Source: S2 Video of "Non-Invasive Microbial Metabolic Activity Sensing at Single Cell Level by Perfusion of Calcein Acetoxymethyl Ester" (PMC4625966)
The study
The authors grow wild-type Corynebacterium glutamicum (ATCC 13032) as single-layer microcolonies in 1 µm high microfluidic chambers at 30°C. The perfused medium contains calcein acetoxymethyl ester (CAM), which esterases inside the cell convert to fluorescent calcein. They test whether this signal can report metabolic activity in single cells over time.

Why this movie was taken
It is part of testing the method in complex medium (brain heart infusion, BHI) under non-toxic conditions. Three panels show example colonies at pH 6.6 (left), pH 7.0 (middle) and pH 7.4 (right). Grey is phase contrast; blue is calcein fluorescence, which depends on CAM uptake, its conversion and any loss of calcein from the cell. Each panel has its own printed clock, running from 0.0 or 0.1 h to 4.8 h. The methods give 8 min between images; the file has more distinct frames than this implies, so the movie's frame spacing is unsure. Scale bars 10 µm.

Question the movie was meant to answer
Do colony growth and calcein fluorescence depend on the pH of the medium, and how do they change over time?

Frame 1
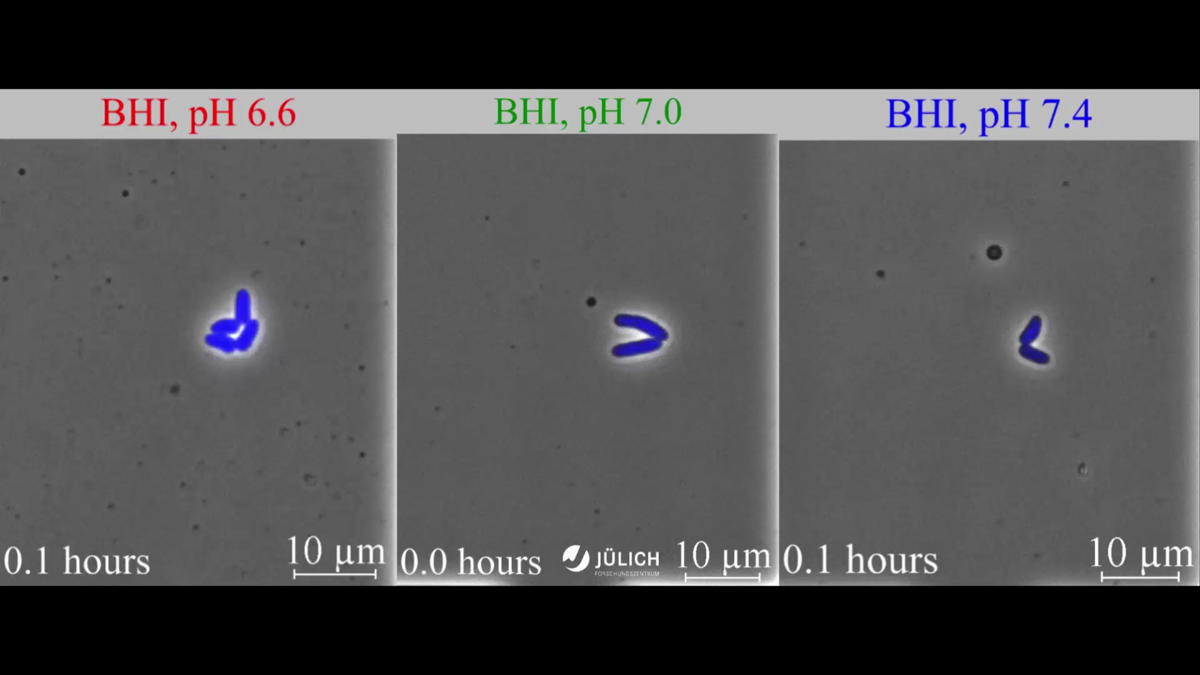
Each rod is a *Corynebacterium glutamicum* cell, a Gram-positive bacterium known to insert new wall at its poles and to split abruptly at the septum, in about 10 ms, so that daughters snap into a V while still hinged at one edge [PMC4999543]. The 1 µm chamber keeps the descendants in one layer, while perfused BHI feeds them and supplies CAM. Uncharged, non-fluorescent CAM must cross the mycolic acid-containing envelope; esterases then cut it to charged, fluorescent calcein, which leaves poorly unless exported. The signal therefore balances uptake and cleavage against loss and dilution by growth, and is not a direct readout of metabolism. External pH could shift any of these terms, although this species is known to hold its cytoplasm near pH 7.5 across external pH 6 to 9 [PMC2807442].

All three colonies are at an early stage, but they start unequally. The two pH 7.4 cells are short, about 4 µm, as expected soon after a snap. The two pH 7.0 cells also sit in a V but are long, about 6 to 7 µm, so their snap lies most of a cycle back and they together hold about as much cell area as the four cells at pH 6.6. Growth must therefore be judged by area as well as number. Calcein already fills every cell, showing that uptake and esterase activity preceded this frame. It is brightest at pH 6.6, lower at pH 7.0 and lowest at pH 7.4, possibly because of pH, but different loading histories or founder physiology could also explain it.

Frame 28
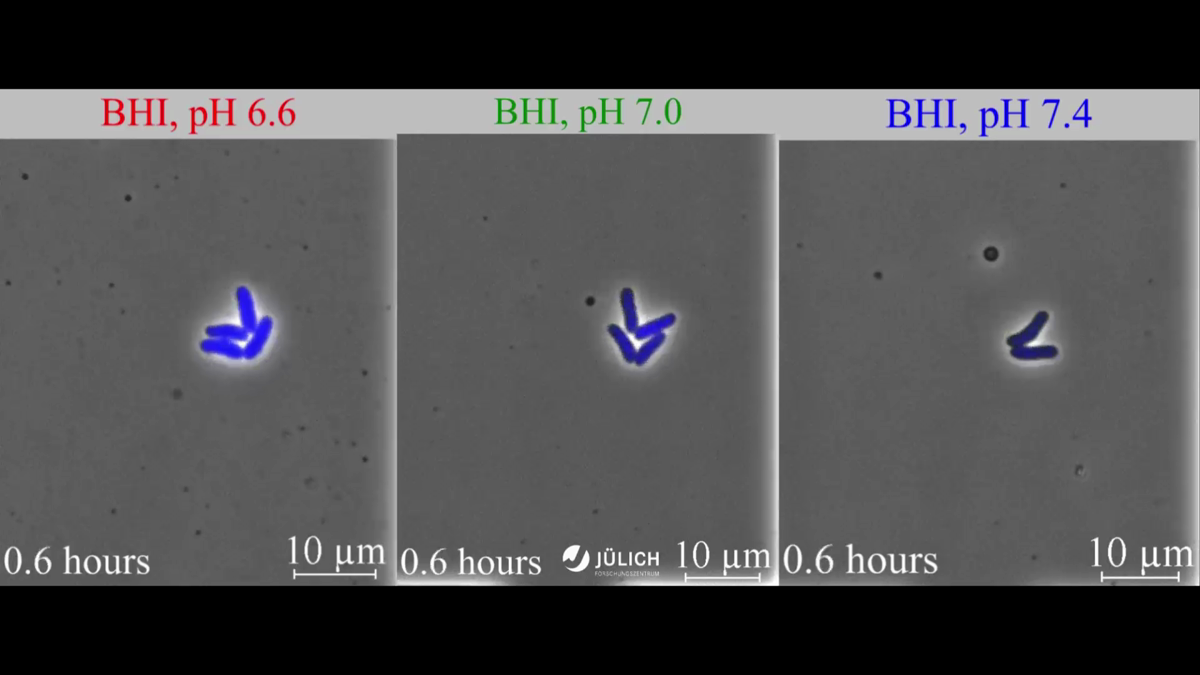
Both founders at pH 7.0 split, making four cells. One snaps into a V by 0.2 h and its neighbour follows by about 0.3 h, each between consecutive views. That abruptness fits mechanical fracture of the outer wall around a septum completed earlier, so these divisions reflect the founders' advanced cell cycle more than any pH effect. Their near-synchrony suggests they are sisters. The four cells at pH 6.6 and the two at pH 7.4 lengthen without dividing, so growth proceeds at all three pH values; counts alone would mislead here.

Calcein fades most clearly at pH 7.4, where no division occurred. Division partitions calcein without lowering its concentration, whereas elongation dilutes it. The pH 7.4 cells gain about half in area and lose a little over a third of their signal, which is what dilution alone predicts, so cleavage of new CAM there roughly balances any export. The pH 7.0 cells fade less than they grow, so on average they gain some calcein, but unevenly: after the second split the outer daughter dims by about a third while its inner sister dims only slightly. The pH 6.6 cells stay bright, perhaps through greater supply or retention, although a saturated display could hide modest loss.

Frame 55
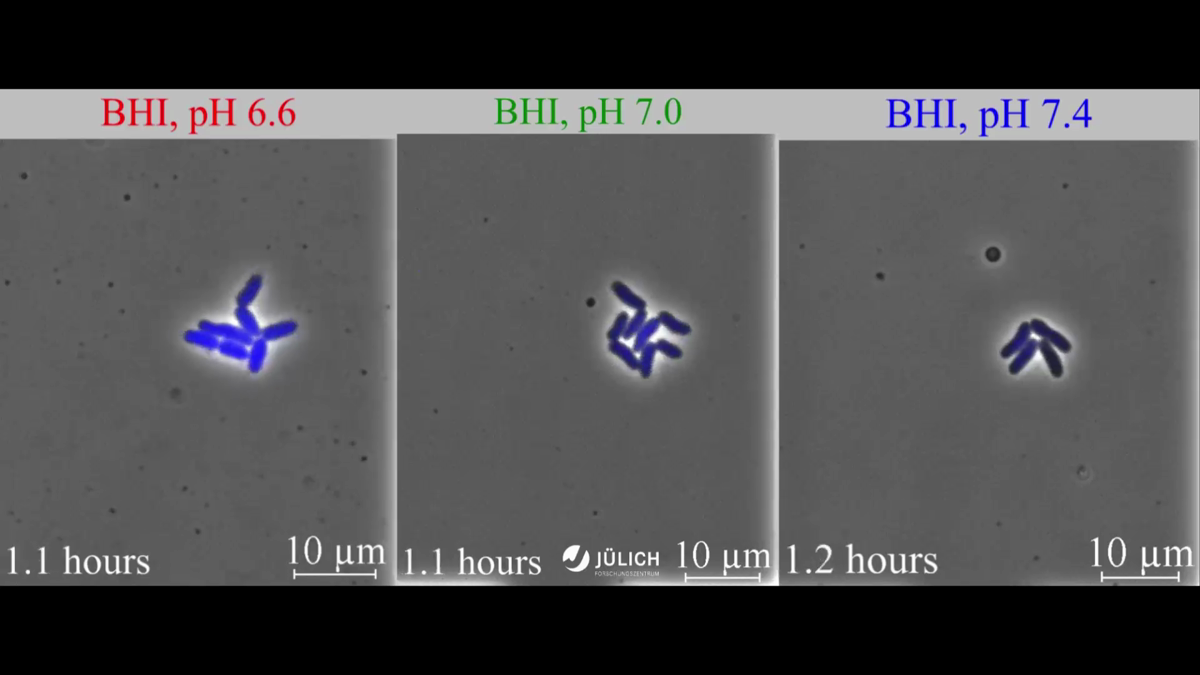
All three colonies go through a round of division at similar times, but their growth already differs: cell area has risen about 1.9-fold at pH 6.6, 2.1-fold at pH 7.0 and 2.4-fold at pH 7.4. At pH 7.4 both cells snap by 0.8 h, making four. At pH 7.0 two cells split by 0.8 h and the other two by 1.0 h, making eight, about 0.6 to 0.7 h after the founders' divisions; this is the first nearly complete cycle the movie shows. At pH 6.6 two cells snap by 0.9 h and a third separates by 1.1 h, leaving seven cells and one of them long, probably pre-divisional.

Calcein falls abruptly in some cells in the very image that shows their snap. The pH 7.4 cells lose about 40% while growing only about a tenth, and at pH 6.6 the outer daughter of the topmost pair drops while its inner sister barely changes. Growth dilution is too slow for this, so some cells probably lose calcein around septation, or export differs between sisters once the septum closes; light from bright neighbours may exaggerate the contrast. At pH 7.0 the inner rod that stayed bright earlier even gains calcein before it splits into a bright and a dim daughter. The pH 6.6 colony stays brightest while nearly doubling its area, so CAM cleavage is probably replacing much of what growth dilutes.

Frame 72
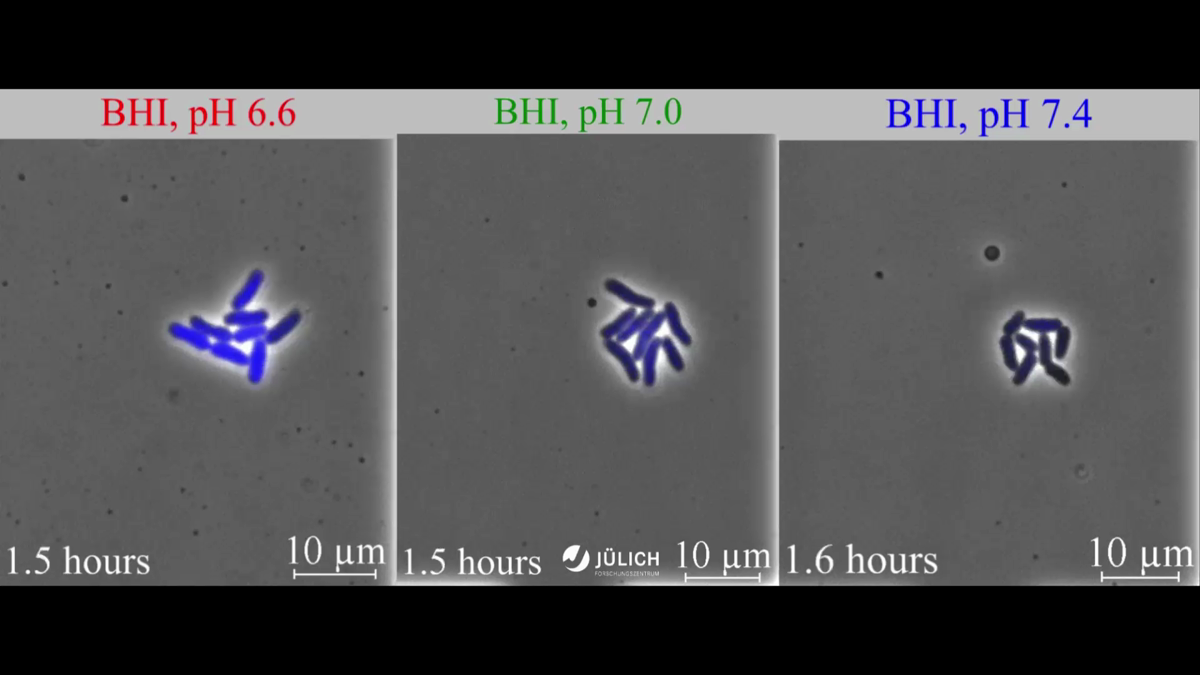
The pH 7.4 colony completes another round of division: one rod snaps by 1.4 h and the other three by 1.6 h, giving eight cells, about 0.6 to 0.8 h after the last round. That matches the earlier pH 7.0 cycle. The eight pH 7.0 cells only lengthen, and so are between divisions. At pH 6.6 the long rod snaps by 1.3 h, and its moving daughters swing the neighbouring cell around. This brings the colony to eight; the long rod was one of the seven cells counted earlier.

Calcein changes in both directions and cell by cell. At pH 6.6 the cell at the right edge dims by more than a third while lengthening by about a quarter, so dilution alone cannot explain it; its continued growth argues against lysis and favours export or reduced CAM conversion. The long rod's outer daughter also dims relative to its sister. Yet the topmost outer daughter, which had dimmed after its snap, regains about 40% by 1.5 h, so dimming is reversible. At pH 7.4 calcein also rises until 1.3 h, mainly in the two left rods, then falls again as the rods snap. Elongation cannot raise a dye's concentration, so these cells are still making calcein faster than they lose it, at least for a time. By 1.6 h most pH 7.4 cells are dim but dividing, so low calcein here does not mean inactivity.

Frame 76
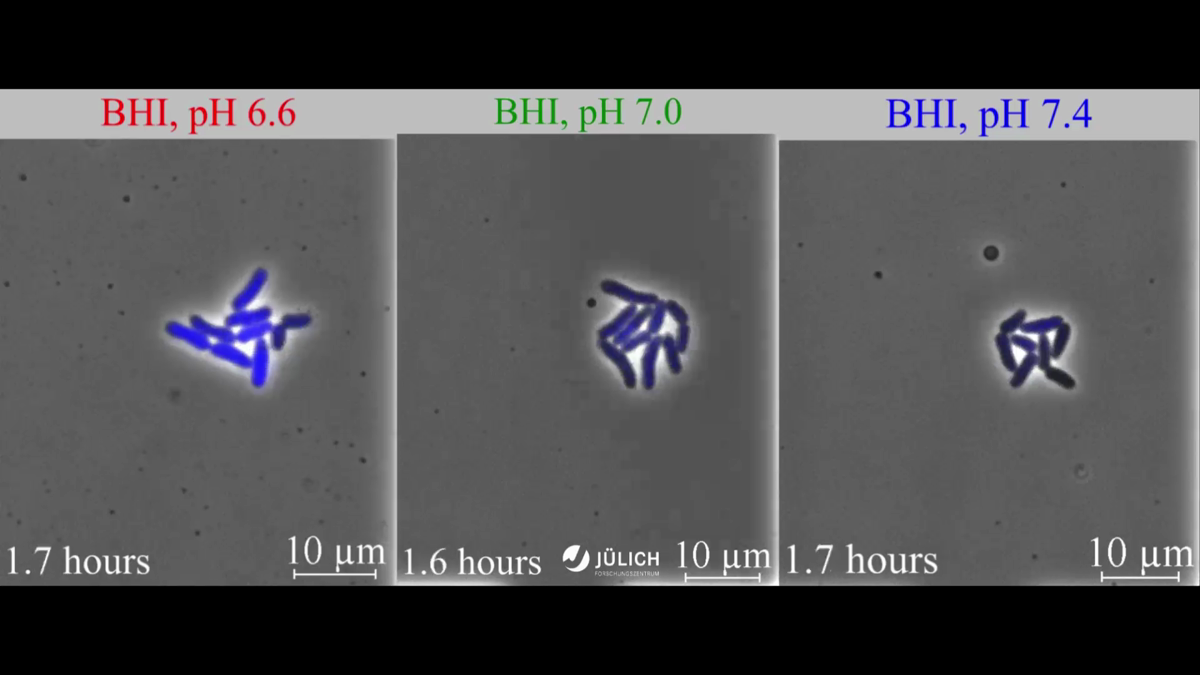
The dimmest cell at pH 6.6 divides, confirming that a *C. glutamicum* cell that has lost most of its calcein is still completing its cycle. The right-edge rod snaps into two daughters hinged at an angle, bringing the colony to nine while its brighter neighbours only lengthen. Both daughters are dim, as expected if they share a cytoplasm depleted before the septum broke. This rules out death as the cause of the earlier dimming, but export and reduced CAM conversion both remain possible.

At pH 7.0 the next round begins: a long central rod splits and its halves swing apart, and the bent rod at the right edge breaks into two angled daughters, making ten cells. These divisions come about 0.6 to 0.8 h after the last round, so the cycle is holding steady, although the cells are losing synchrony. The eight pH 7.4 cells, which have just divided, only elongate slightly and stay nearly dark.

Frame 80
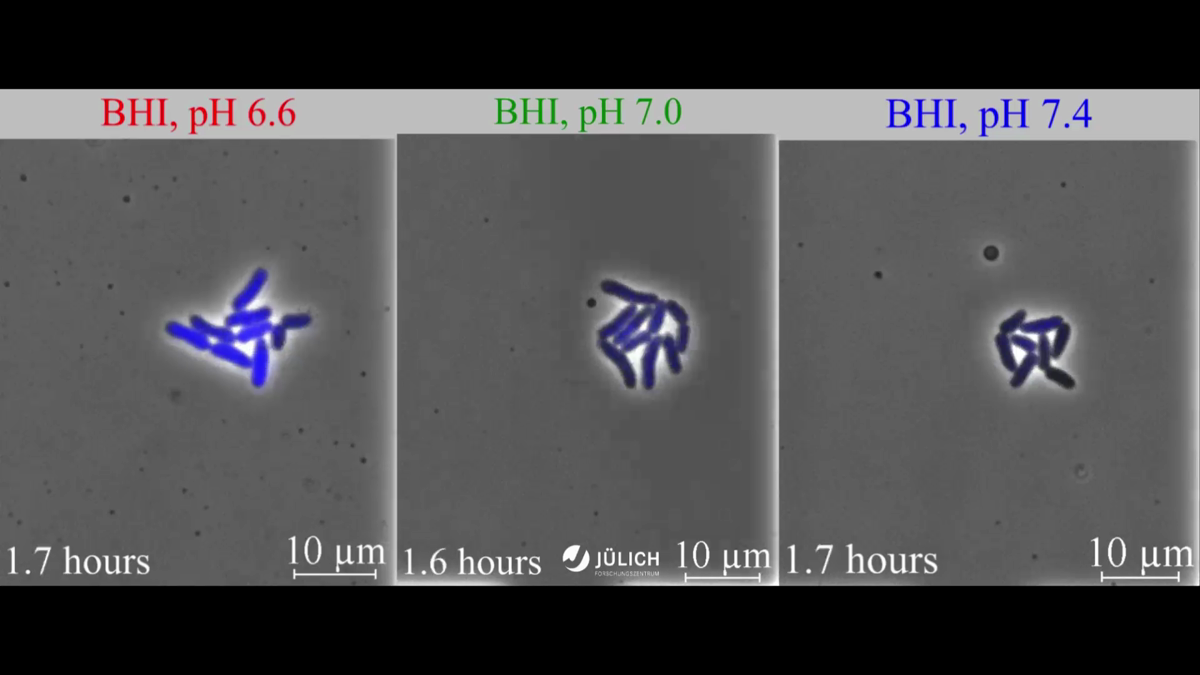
None of the three colonies changes here, because the same recorded image is still being shown: all three printed clocks stand still at 1.6 to 1.7 h. The *C. glutamicum* cells were photographed about every 8 min, so this stillness is neither a pause in growth nor evidence about how fast the snap is or how stable each cell's calcein is. It says nothing new about pH. The comparison that carries biology is with the next image.

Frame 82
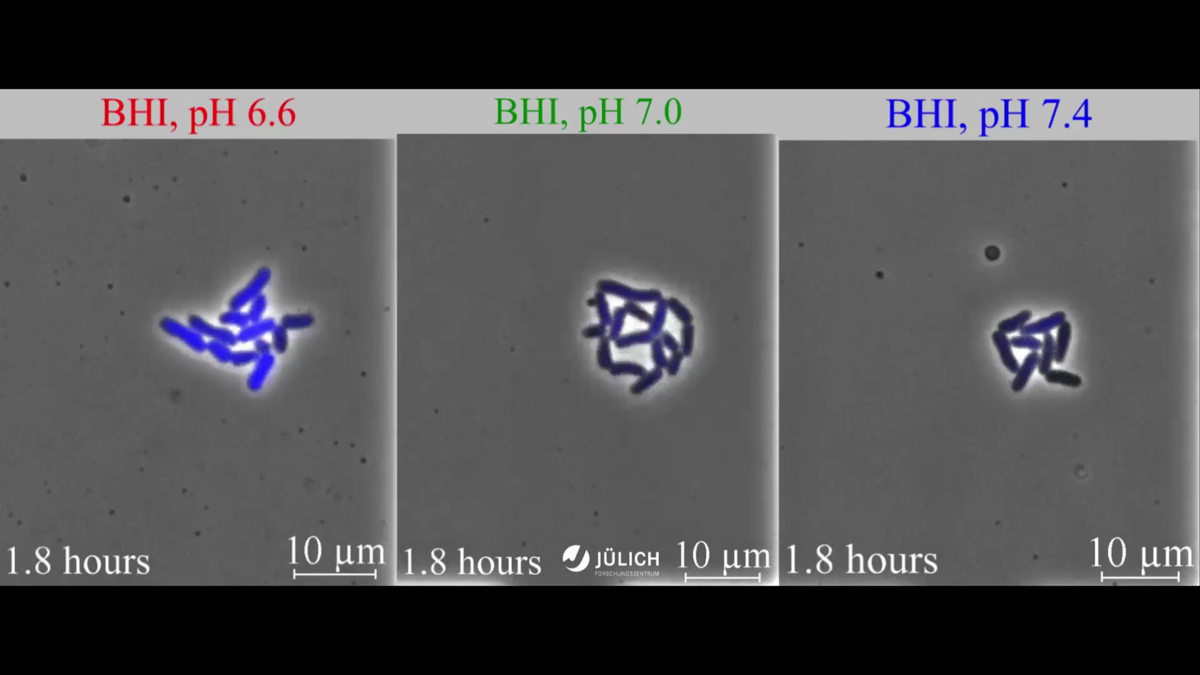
The pH 7.0 colony finishes nearly all of its third division round in one burst. Five of the six cells still undivided split within about 0.2 h, raising the count from ten to about fifteen and leaving only the long top rod whole. The earlier comment about lost synchrony was therefore premature. The daughters part at steep angles and push their neighbours around, turning a bundle of parallel rods into an open ring. Growth alone could not reorganise the colony so fast, so this is probably elastic energy released as the outer walls fracture.

At pH 6.6 three bright rods divide, giving about twelve cells. High calcein therefore does not prevent division either. The bottom rod divides very unequally, into a long bright cell and an inner daughter less than half its length that holds only about half its calcein. The end that became this daughter was already dimmer at 1.7 h, so the septum had probably closed off a separate compartment before the snap. *C. glutamicum* is known not to place its septum precisely at midcell [PMC3566199]. The pH 7.4 cells mainly lengthen and shift, one swinging outward, consistent with their more recent division.

Calcein drops a little further at pH 7.0 while pH 6.6 stays far brighter. Both colonies are dividing, so the difference more likely lies in dye supply, cleavage or retention than in growth.

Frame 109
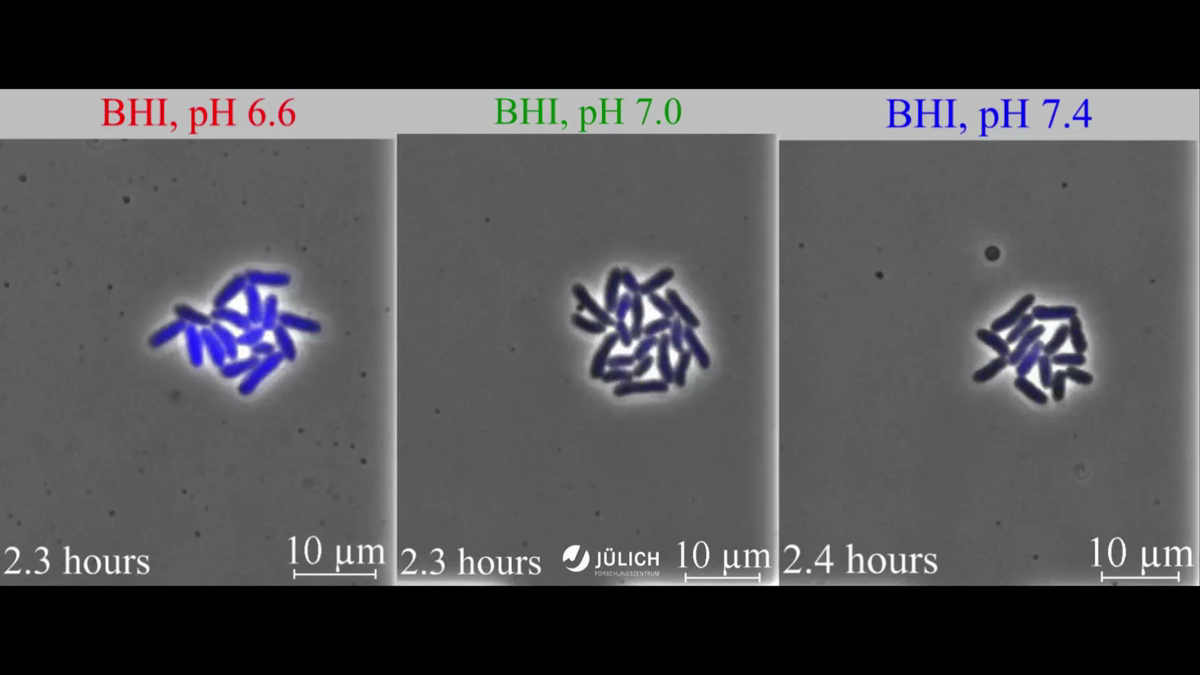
Division continues at all three pH values, now most visibly at pH 7.4, where the eight cells lengthen until about 2.1 h and most then snap by 2.2 to 2.4 h, giving roughly fourteen. That again comes 0.6 to 0.8 h after the last round, although these cells hold very little calcein. At pH 7.0 the long top rod splits by 1.9 h, only one image after its relatives, so it was barely behind; its longer right-hand daughter snaps again by 2.3 h, as other interior rods also split.

At pH 6.6 four rods divide, taking the colony from about twelve to sixteen. One, beside the outermost left rod, was already dimmer in its outer half before its daughters separated into a dim and a bright cell. This suggests its septum had closed before the snap, so the sisters' calcein had begun to diverge independently.

Calcein at pH 6.6 now declines more broadly, still unevenly. In the other colonies outer cells are mostly darkest, perhaps from real differences in retention or supply, or from neighbours' light brightening the interior. One interior pH 7.0 rod brightens by almost half between 1.9 and 2.0 h while the rod beside it stays dark, so neighbours' light cannot be the whole cause; CAM cleavage must have outpaced loss in that cell.

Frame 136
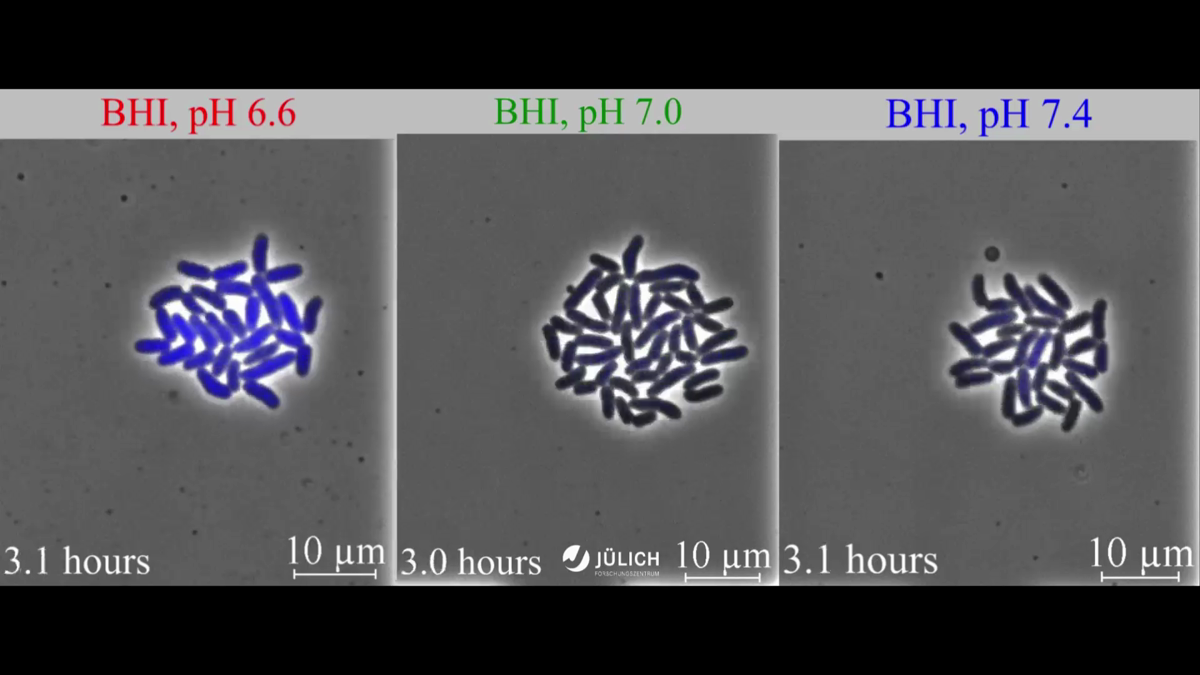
All three colonies complete most of another division round, roughly doubling their cell numbers. At pH 6.6 the long bottom rod snaps by 2.5 h, rods at the top and right edge by 2.7 h, and a side-by-side group by 2.9 h, each folding into a V so that the daughters nest as chevrons. These neighbours are probably close kin at similar cycle stages, though one snap could also strain the next wall.

The pH 7.0 colony divides from about 2.4 h, and some bottom-edge daughters split again by 3.0 h, preserving a cycle near 0.6 h.

The pH 6.6 colony has gone from four cells to about 29, while two founders have yielded about 40 at pH 7.0 and nearly 30 at pH 7.4. The pH 7.0 founders were long, so cell area compares better: it has risen about 7-fold at pH 6.6, 10-fold at pH 7.0 and 12-fold at pH 7.4. The pH 6.6 colony therefore grows more slowly, continuing the difference seen since the first hour, although one colony each cannot prove that pH is the cause. Slower dilution could help keep calcein high there, but probably not explain the whole gap.

